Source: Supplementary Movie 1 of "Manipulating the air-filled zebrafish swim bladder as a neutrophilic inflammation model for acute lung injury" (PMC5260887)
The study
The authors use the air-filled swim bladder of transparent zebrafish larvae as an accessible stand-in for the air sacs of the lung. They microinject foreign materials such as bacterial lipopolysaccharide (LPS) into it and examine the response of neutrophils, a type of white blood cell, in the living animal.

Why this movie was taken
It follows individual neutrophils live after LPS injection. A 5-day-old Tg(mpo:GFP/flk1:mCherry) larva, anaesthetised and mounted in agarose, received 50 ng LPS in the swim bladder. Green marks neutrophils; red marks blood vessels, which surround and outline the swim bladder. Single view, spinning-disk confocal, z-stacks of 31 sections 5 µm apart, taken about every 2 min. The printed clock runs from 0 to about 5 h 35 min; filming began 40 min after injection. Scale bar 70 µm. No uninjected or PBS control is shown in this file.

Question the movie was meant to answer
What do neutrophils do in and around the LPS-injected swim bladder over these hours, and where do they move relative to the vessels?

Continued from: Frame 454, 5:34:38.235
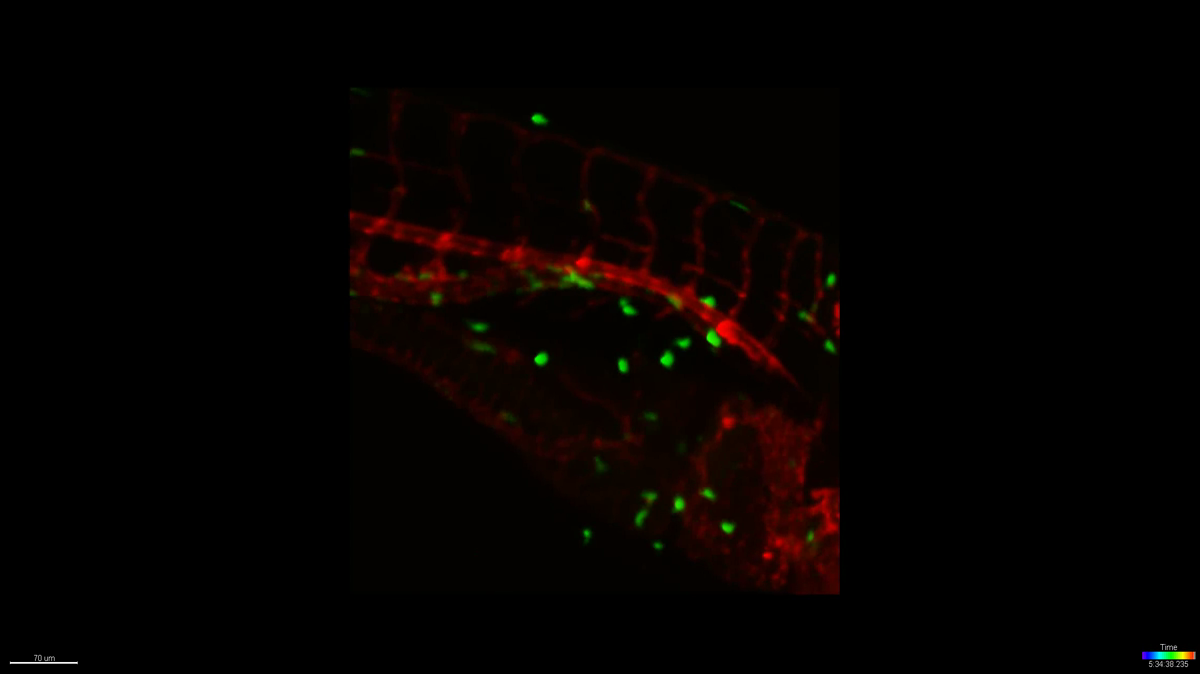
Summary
The swim bladder, like an alveolus, is a gas-filled sac defended by motile neutrophils. At 0:00, 40 minutes after LPS, neutrophils already gather at both ends and about five overlie the bladder. That number reaches about ten by 0:26, 16 by 0:39, and 16–18 from about 0:45 to 1:55. It then declines, to about 13 between 2:00 and 3:00, nine at 3:40 and six or seven after four hours, with only a small rebound near 5:13. Cells changing depth could contribute.

Instead of one stable cluster, neutrophils repeatedly gather and disperse, at roughly 1:12, 1:48, 2:08, 2:48 and 3:39. Groups are small, from three to about eight cells, and become looser and rarer after about 3:45. A brief neighbour signal acting over a more lasting cue would explain this, but neither is measured.

As the bladder thins, dim GFP-positive cells along the ventral trunk vessel rise from four or five per frame to 12–15 between about 3:13 and 4:10, and stay numerous. Brighter neutrophils cross the trunk vessel in both directions, travel beside intersegmental vessels and patrol below the bladder, typically at 4–10 µm/min and occasionally faster.

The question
The movie answers this partly. Neutrophils accumulate over the bladder for about an hour, remain there for another, then become fewer (compare 0:00, 1:16 and 4:09), while staying motile and clustering transiently (2:08, 3:39). They enter partly along the bladder's ends and partly from the dorsal side across the trunk vessel, first seen at 0:14–0:21. They also leave by the same kinds of route; the intervals ending at 1:32, 2:28 and 5:34 show traffic both ways. Most crossing cells were visible in tissue beforehand, favouring perivascular routes.

No exit from blood is clearly resolved. The projected view cannot separate lumen from wall, or inside from outside a vessel, and time points nearly two minutes apart leave many identities uncertain. Without a PBS or uninjected control, LPS effects cannot be separated from wounding or ordinary patrolling.

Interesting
Neutrophil groups form and dissolve repeatedly, and their assembly point shifts (1:12–3:39). This could be self-limiting swarming. In zebrafish wounds, Cxcr1 promotes clustering but is quickly desensitized, while Cxcr2 sustains two-way movement that aids dispersal (PMC6856356); something similar may act here. I am confident of the regrouping, but not of the cause. Blocking LTB4 synthesis or either receptor, with PBS-injected siblings and automated tracking, would test it.

Neutrophils apparently shuttle across the trunk vessel, including a possible round trip between about 4:30 and 5:17. Recruitment may therefore be reversible, which would help explain the decline over the bladder. Two-way traffic is fairly secure; single-cell round trips are tentative. Photoconverting bladder neutrophils and following them in 3D would show whether they leave and return.

The late dim cells at the trunk vessel (3:39, 5:34) appear while the bladder empties, but that timing doesn't show that one population became the other. They could be neutrophils adhering or rolling inside, crawling outside, or weakly marked cells in the adjacent kidney. Brief beaded rows along gut and intersegmental vessels (4:36, 4:45) suggest that some neutrophils are in circulation by then. Fast imaging with a fluorescent plasma tracer would place the dim cells, and a second neutrophil reporter would identify them.

